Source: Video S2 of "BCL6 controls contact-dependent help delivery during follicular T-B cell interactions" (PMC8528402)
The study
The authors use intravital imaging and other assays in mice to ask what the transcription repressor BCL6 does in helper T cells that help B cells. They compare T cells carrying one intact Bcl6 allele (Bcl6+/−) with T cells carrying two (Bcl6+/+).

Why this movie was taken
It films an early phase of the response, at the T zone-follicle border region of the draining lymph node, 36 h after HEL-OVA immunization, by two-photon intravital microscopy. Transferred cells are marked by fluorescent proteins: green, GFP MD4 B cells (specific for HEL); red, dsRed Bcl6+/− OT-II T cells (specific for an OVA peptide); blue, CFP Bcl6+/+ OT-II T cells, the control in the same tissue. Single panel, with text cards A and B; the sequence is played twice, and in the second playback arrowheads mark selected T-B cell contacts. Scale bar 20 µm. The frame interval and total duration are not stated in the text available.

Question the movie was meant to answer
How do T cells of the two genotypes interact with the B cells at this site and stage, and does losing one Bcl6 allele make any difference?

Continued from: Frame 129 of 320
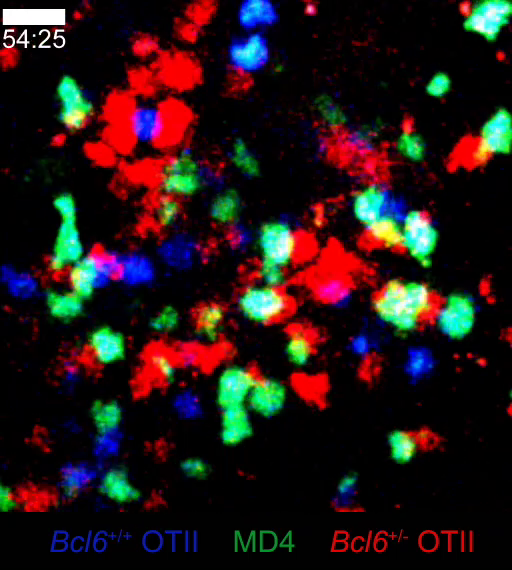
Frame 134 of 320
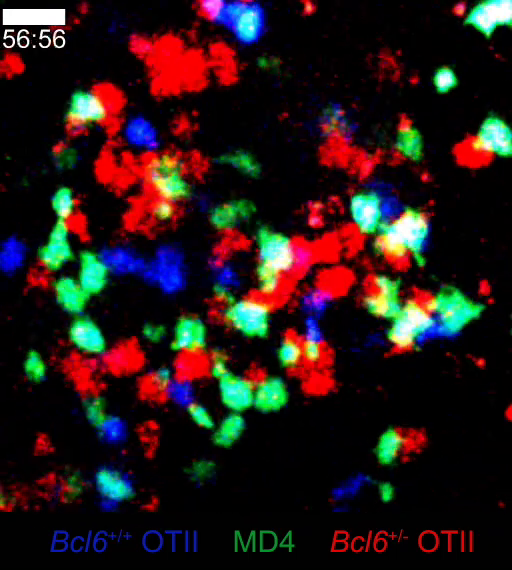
Both genotypes are recruiting B cells as others move on, and a B cell's own crawling helps set who meets whom. One Bcl6+/+ search can be followed from release to re-engagement: the T cell that let go of its B cell near the lower-right edge by 52:54 crawls up to the right-centre group, touches a B cell there by 54:55, about two minutes later, and is wedged between two B cells by 56:26, although Bcl6+/− signal already lies there. One allele fewer thus gives or costs no obvious exclusive hold on a B cell.

A dim B cell left of centre moves away from one Bcl6+/− T cell and settles against another by 56:26, probably also rising into better focus. In the upper left, a Bcl6+/− T cell meets a B cell by 55:56. Another moves from the left B-cell group onto the elongated B cell's flank, while Bcl6+/+ T cells stay beside the group.

Near the lower edge, a B cell draws away from its Bcl6+/+ partner but stays linked by a thin process of its own at 55:56 and 56:56, as if adhesion yields last at one point. The far-right Bcl6+/− pair persists. A small B-cell body separates from the central column, more likely a hidden neighbour than a daughter.

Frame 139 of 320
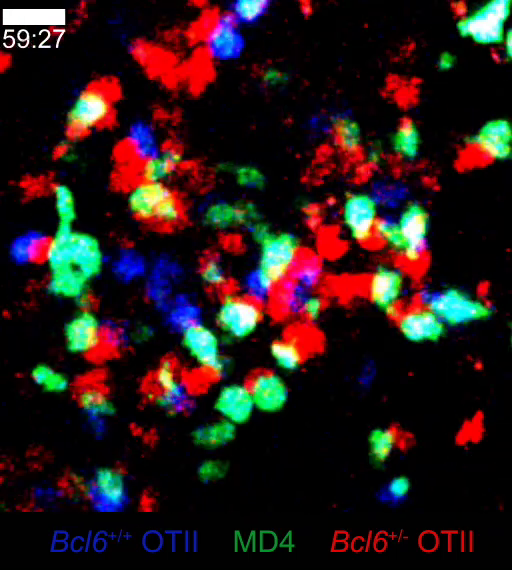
Engagement now works in both directions: T cells crawl to B cells, while B cells also reach toward T cells. On the left, a B cell extends to a Bcl6+/+ T cell by about 57:26 but has drawn back by 59:27 as neighbouring B cells gather, so this touch did not hold. Another Bcl6+/+ T cell from that group crawls to a B cell below by 58:57, which keeps Bcl6+/− signal at its other end. A Bcl6+/− T cell likewise comes against the flank of a nearby B cell.

Passing and held contacts again occur in both genotypes. The Bcl6+/− T cell that had moved onto the elongated left B cell crosses its neck and has nearly left by 59:27. In the right-centre group, the wedged Bcl6+/+ T cell does not let go: its signal overlaps the right-hand B cell and ends at that cell's upper end, probably because the T cell slides over or under it.

Near the lower edge, the Bcl6+/+ T cell and B cell that had been joined by a thin process are apart at 57:26 and close up again by 57:56, so the retreat was temporary; the tether probably kept them within reach. The far-right Bcl6+/− pair still holds.

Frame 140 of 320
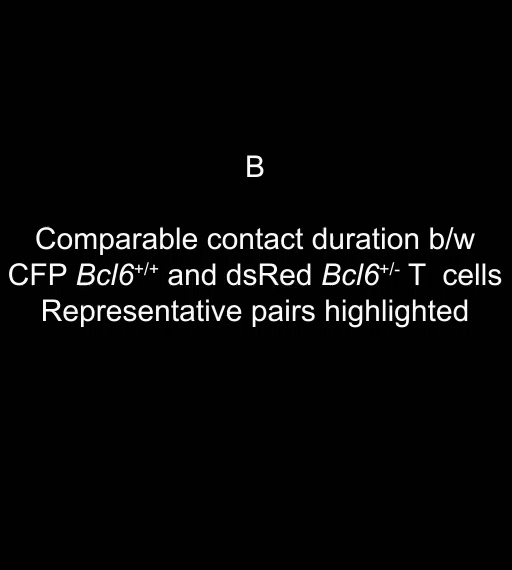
No cells are visible in this interval: a card opens the second playback and restates comparable contact duration for the two genotypes, with representative pairs to be highlighted. The first hour-long pass fits that conclusion without measuring it, since T cells with one or two intact Bcl6 alleles both held B cells for many minutes, slid over them, shared them and let go. Probably, early adhesion depends mainly on peptide recognition and integrin and SLAM-family engagement, which half the Bcl6 dose can still support; a dose effect could still appear later, in follicular positioning or germinal-centre help, which this movie does not test.

The replay should show the same cells again, so the marked pairs can clarify individual contacts but add no independent sample. Pairs chosen as representative also cannot replace durations measured across all contacts, and contacts already under way at the start or unfinished at the end would have only minimum durations.

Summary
At the T zone-follicle border 36 h after immunization, MD4 B cells presumably display OVA peptide to OT-II helper T cells, and recognition should turn crawling encounters into adhesive contacts that deliver help. At 00:00, T cells of both genotypes already touched B cells. By 08:34, some pairs had dissolved while neighbours held. Near the lower edge, a Bcl6+/+ T cell trailed its crawling B cell from 09:34 or earlier until about 34 min, when Bcl6+/− signal moved into that contact. At the far right, a Bcl6+/− T cell held a B cell from about 20:39 to the end at 59:27, at least 38 min and the longest contact I followed; a Bcl6+/+ T cell shared that B cell from about 30 min, then reached along to a second B cell and let go by 37:17. Other T cells stayed unattached for minutes between partners: a Bcl6+/− T cell for about five (16:38 to 21:40), a Bcl6+/+ T cell for about two (52:54 to 54:55). Early help at this border thus looks like serial, reversible engagement, set partly by B-cell movement and local crowding.

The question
The movie answers partly. T cells with one intact Bcl6 allele reached B cells, held them for many minutes, shared them with controls and released them, and I saw no consistent difference from Bcl6+/+ cells. In single time points, similar shares of Bcl6+/− and Bcl6+/+ T-cell bodies touched a B cell (about 55% and 57%; about 38-39% expected from crowding alone), and the two longest contacts followed, each only a minimum, were one of each genotype. Frames 21-139 show this, notably 62-139 (far right), 40-90 (lower edge), 84 (shared B cells), 67 and 115 (release in both genotypes). This agrees with the authors' cards at frames 1 and 140, but those state the conclusion. The replay marks one pair of each genotype, at 23:11-24:11, and adds no independent cells. Contacts were not all timed, overlap in depth blurs many, and a small difference, or one arising later, remains possible.

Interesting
1. Single B cells engaged T cells of both genotypes (31:44, far right). They may pool help, or T cells may compete for peptide. Sharing is fairly certain here, its function unknown. Calcium reporters in both T cells, with B-cell peptide load varied, would test this.

2. Bcl6+/− T cells form a mass about 20-25 µm across in the upper left, with no obvious B cell at its centre, at 31:44 and still at 47:22. They could be gathered around an unlabelled dendritic cell; T-T adhesion, one engulfing phagocyte or depth overlap are alternatives. I am unsure. Labelled dendritic cells, three-dimensional stacks and swapped fluorophores would discriminate.

3. Contacts often ended, or nearly ended, through a thin link: a Bcl6+/+ T cell kept a tail on its B cell at 36:47, and near the lower edge a B cell's process reached its Bcl6+/+ partner at 56:56 before the pair closed up again by 57:56. Such tethers could make broken-looking contacts continuous. I am moderately confident of the links, less of their adhesion. Faster imaging with membrane reporters and integrin blockade would test it.

